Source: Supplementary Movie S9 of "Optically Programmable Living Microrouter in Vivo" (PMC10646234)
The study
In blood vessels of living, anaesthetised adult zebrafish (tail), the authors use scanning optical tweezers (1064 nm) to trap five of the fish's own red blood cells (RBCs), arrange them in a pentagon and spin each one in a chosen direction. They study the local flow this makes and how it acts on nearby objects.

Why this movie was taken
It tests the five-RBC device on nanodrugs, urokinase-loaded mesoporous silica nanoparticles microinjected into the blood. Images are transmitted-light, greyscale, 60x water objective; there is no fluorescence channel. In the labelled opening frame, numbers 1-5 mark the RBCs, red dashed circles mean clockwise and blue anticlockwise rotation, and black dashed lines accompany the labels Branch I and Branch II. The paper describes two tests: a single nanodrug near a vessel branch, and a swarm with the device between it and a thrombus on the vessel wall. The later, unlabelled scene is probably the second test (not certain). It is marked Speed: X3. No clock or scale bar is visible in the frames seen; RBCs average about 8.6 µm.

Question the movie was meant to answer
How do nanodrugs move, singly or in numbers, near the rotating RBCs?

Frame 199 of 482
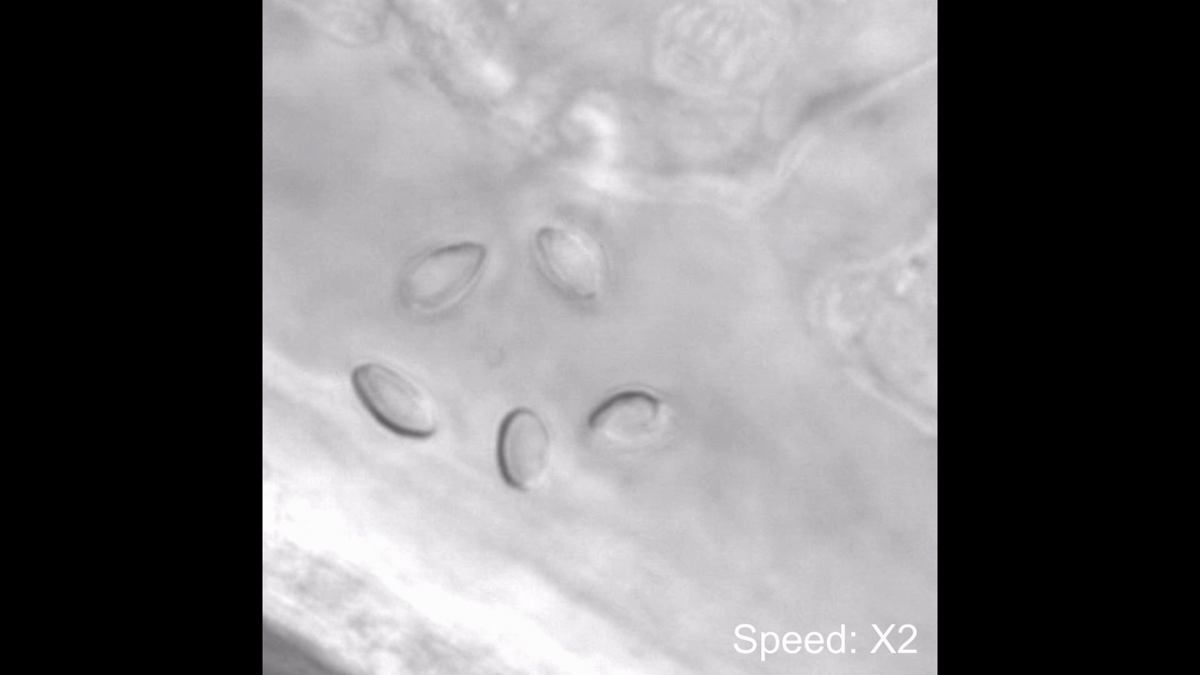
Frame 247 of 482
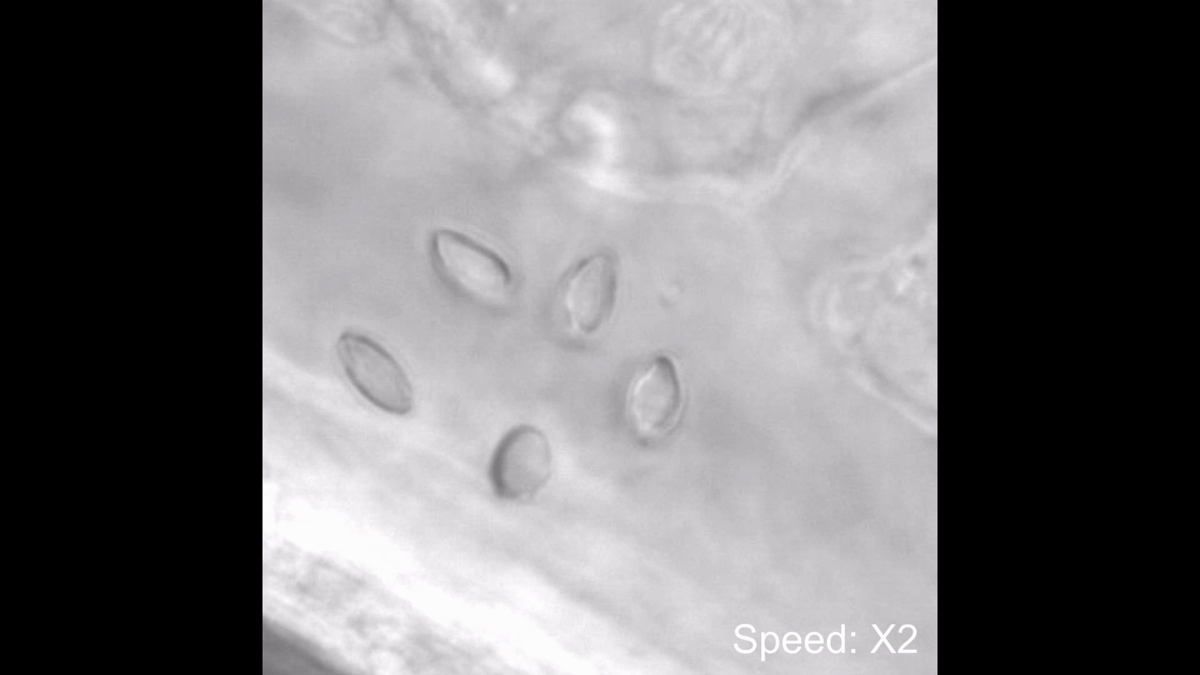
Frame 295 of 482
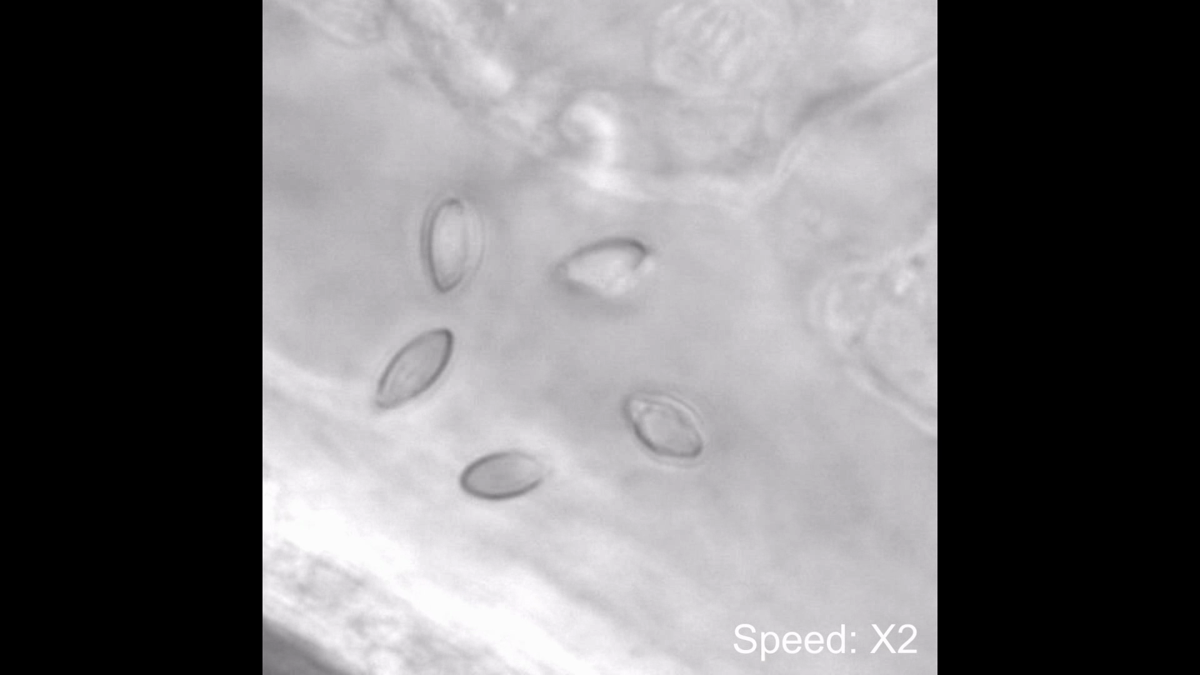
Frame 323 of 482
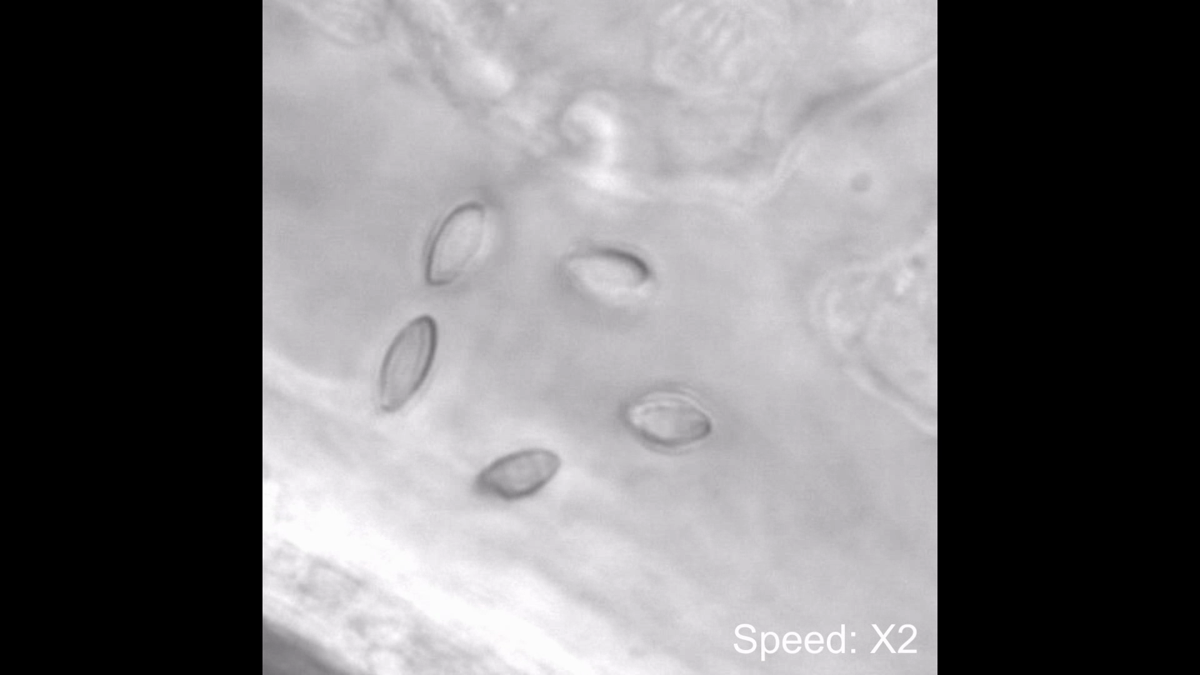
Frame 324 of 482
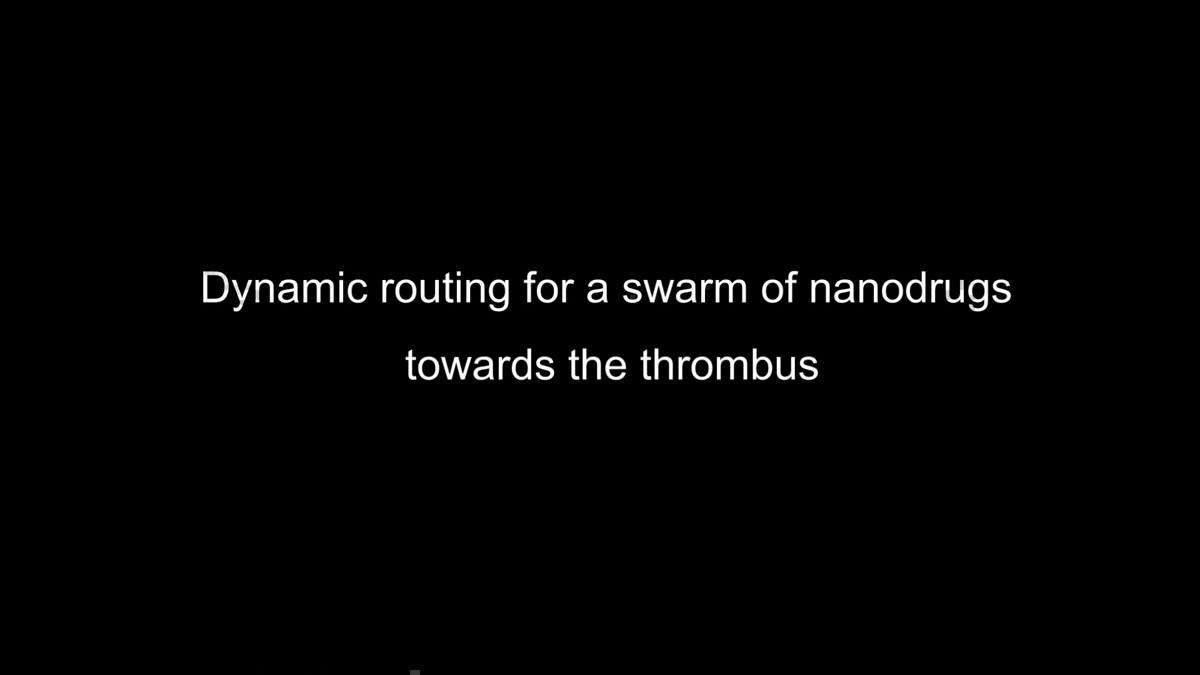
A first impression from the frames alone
RBC 2 seems locked to exactly half a turn per trap cycle, not slipping at random. In the sheets, frames about three drive turns apart (155, 199, 242, 286; 166, 209, 253, 296; 177, 220, 264, 307) show RBC 2 at nearly the same angle each time. RBC 3 at the same trap phases drifts through different angles, so it does slip. The notes put RBC 2 at about half the pace of RBCs 1, 4 and 5. A steady half-turn per cycle fits a two-ended cell handed from one tip to the other each cycle, a subharmonic lock. The handover is inference. A cell in this state would be a regular, predictable half-speed stirrer.

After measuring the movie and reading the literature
Laser-spun blood cell turns in half steps
In a living fish, one of five blood cells spun together by lasers turned half a turn, with its two ends trading places, each time its neighbours made a full turn, and one of five cells in a second movie also turned at about half its neighbour's rate.

Three tests are missing. Nobody swept the trap speed in the movies I opened, so a locking plateau is not shown. The laser spots cannot be seen, so which end of the cell is held is inferred. The second S9 test could not be tracked.

What is seen is narrower and solid. In the first S9 test, 1 of 5 cells, RBC 2, makes a half turn each drive cycle. The centres of RBCs 1, 2, 4 and 5 orbit at one rate, 24.86 degrees per frame. RBCs 1 and 4 turn 360 degrees per cycle; RBC 2 turns 179.9, scatter 7.8, with no slip in about twelve cycles; RBC 3 averages 99 with a scatter of 52, so it slips. The ends of RBC 2 trade places: its turn can be followed frame by frame, and pointed and rounded ends alternate at each return.

In S8, 1 of 5 cells repeats it. RBC 1 turns 180.4 degrees, scatter 7.8, while its neighbour RBC 5 turns 360.6. Successive frames show RBC 1 making a half turn in the time RBC 5 makes a full one. After reversal it is again near half rate (+173). Its own orbit was not resolved, so a slower setting for that cell is possible. RBC 4 there was erratic and is not counted. In S7, 0 of 5 cells have a half-rate peak, although four fall 6-31% short of full net turns, through slips or tracking errors. The total is 2 of 15 cells.

The supplement describes a fixed trap plus a spot stepped round a circle. The likeliest reading, about 65%, is that these cells slide through the pivot, pause, and are caught by the other end; two similar ends let the pattern repeat after half a turn. A pivot test agrees, but for RBC 2 it largely restates the half turn, so it is not independent proof. Wall or flow drag remains open.

"Regular half-speed stirrer" goes too far. RBC 2 stalls for about six of every fourteen frames, then swings, while its centre goes round at full rate. Its effect on flow was not measured.

The paper calls the rotation synchronous. Figure 5d, which shows this experiment, gives no cell angles, and neither the text read nor a keyword search mentions half-rate turning. The source is the only paper I opened; the nearest others were seen as abstracts. Losing step and subharmonic locking are known kinds of behaviour; this is a new case with modest biological reach.

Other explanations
1. Random slipping that averages one half: about 3%. Scatter is 7.8 deg; RBC 3 shows slipping (SD 52).

2. Axis ambiguity or aliasing: about 2%. Consecutive frames show the slow turn; the same tracker gives full turns for RBCs 1 and 4.

3. Deliberate half-speed drive. The paper says each cell's speed can be set. For S9 RBC 2, about 5%: its centre orbits at full rate. For S8 RBC 1, about 20%: its own orbit rate was not resolved; the 49% pivot split argues against a one-end-held cell.

4. Wall or flow drag as the main cause: about 20%, untested. In S7 the two wall-side cells, RBCs 2 and 3, have full-rate spectral peaks, but their net turns (-7278 and -6376 deg) fall short of about 9180, by slips or tracking errors I did not separate. So S7 shows no half-rate peak near a wall, but does not clear the wall of blame.

5. Geometry: if the pivot lay on the circle of the moving spot, the chord would turn at half rate. Fitted pivot at 0.62 of the centroid-orbit radius in both half-rate cells, 0.21-0.49 in three full-rate cells; too few cells and too rough to decide. It is a version of the lead explanation.

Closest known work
Nearest paper opened: only PMC10646234 (source). Same cells and drive; it calls the rotation synchronous. What is left as new is a half-turn state in individual cells.

Search abstracts only, not opened, so no claim rests on their contents:
- PMC7375249: RBCs rotated by scanning tweezers in vivo; abstract does not mention half-rate turning. It is the most likely place for an earlier mention.
- PMC4753417: synchronous-to-asynchronous breakdown of magnetic microparticles in a rotating field.
- PMC5698324: trapped silicon nanorod locked to an external clock.
- PMC12923357: subharmonic entrainment in a fibre laser.

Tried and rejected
Autocorrelation at one against two drive periods was dropped: the period is 14.48 frames, odd lags miss by half a frame, and fully locked cells dip too. Allowing for mismatch, RBC 2 keeps a larger odd-even gap (0.10, against 0.03-0.05 in RBCs 1, 4, 5): supportive only.

Segmentation in a check and moments in a check mixed neighbours (they gave 15.4 deg/frame for RBC 1, since corrected). Outputs were lost; the plot for the second S9 test in a check is too disordered to use.

Results against or awkward:
- S8 RBC 4: half-rate peaks in two windows, but -159, -67 and -87 deg per cycle, and -63, SD 79, in a check. Not counted.
- S8 RBC 1: net +91 in a check because the record spans a reversal; +112 per cycle across it; +88 in the last window, where RBC 5 also drops to 158.
- S8 RBCs 2 and 3: full-rate peaks but net turns well short of full.
- S7 RBCs 1-4: net turns 6-31% short of full rate.
- RBC 3 in S9 recurs best at 7 cycles (0.72); too short to call a lock.

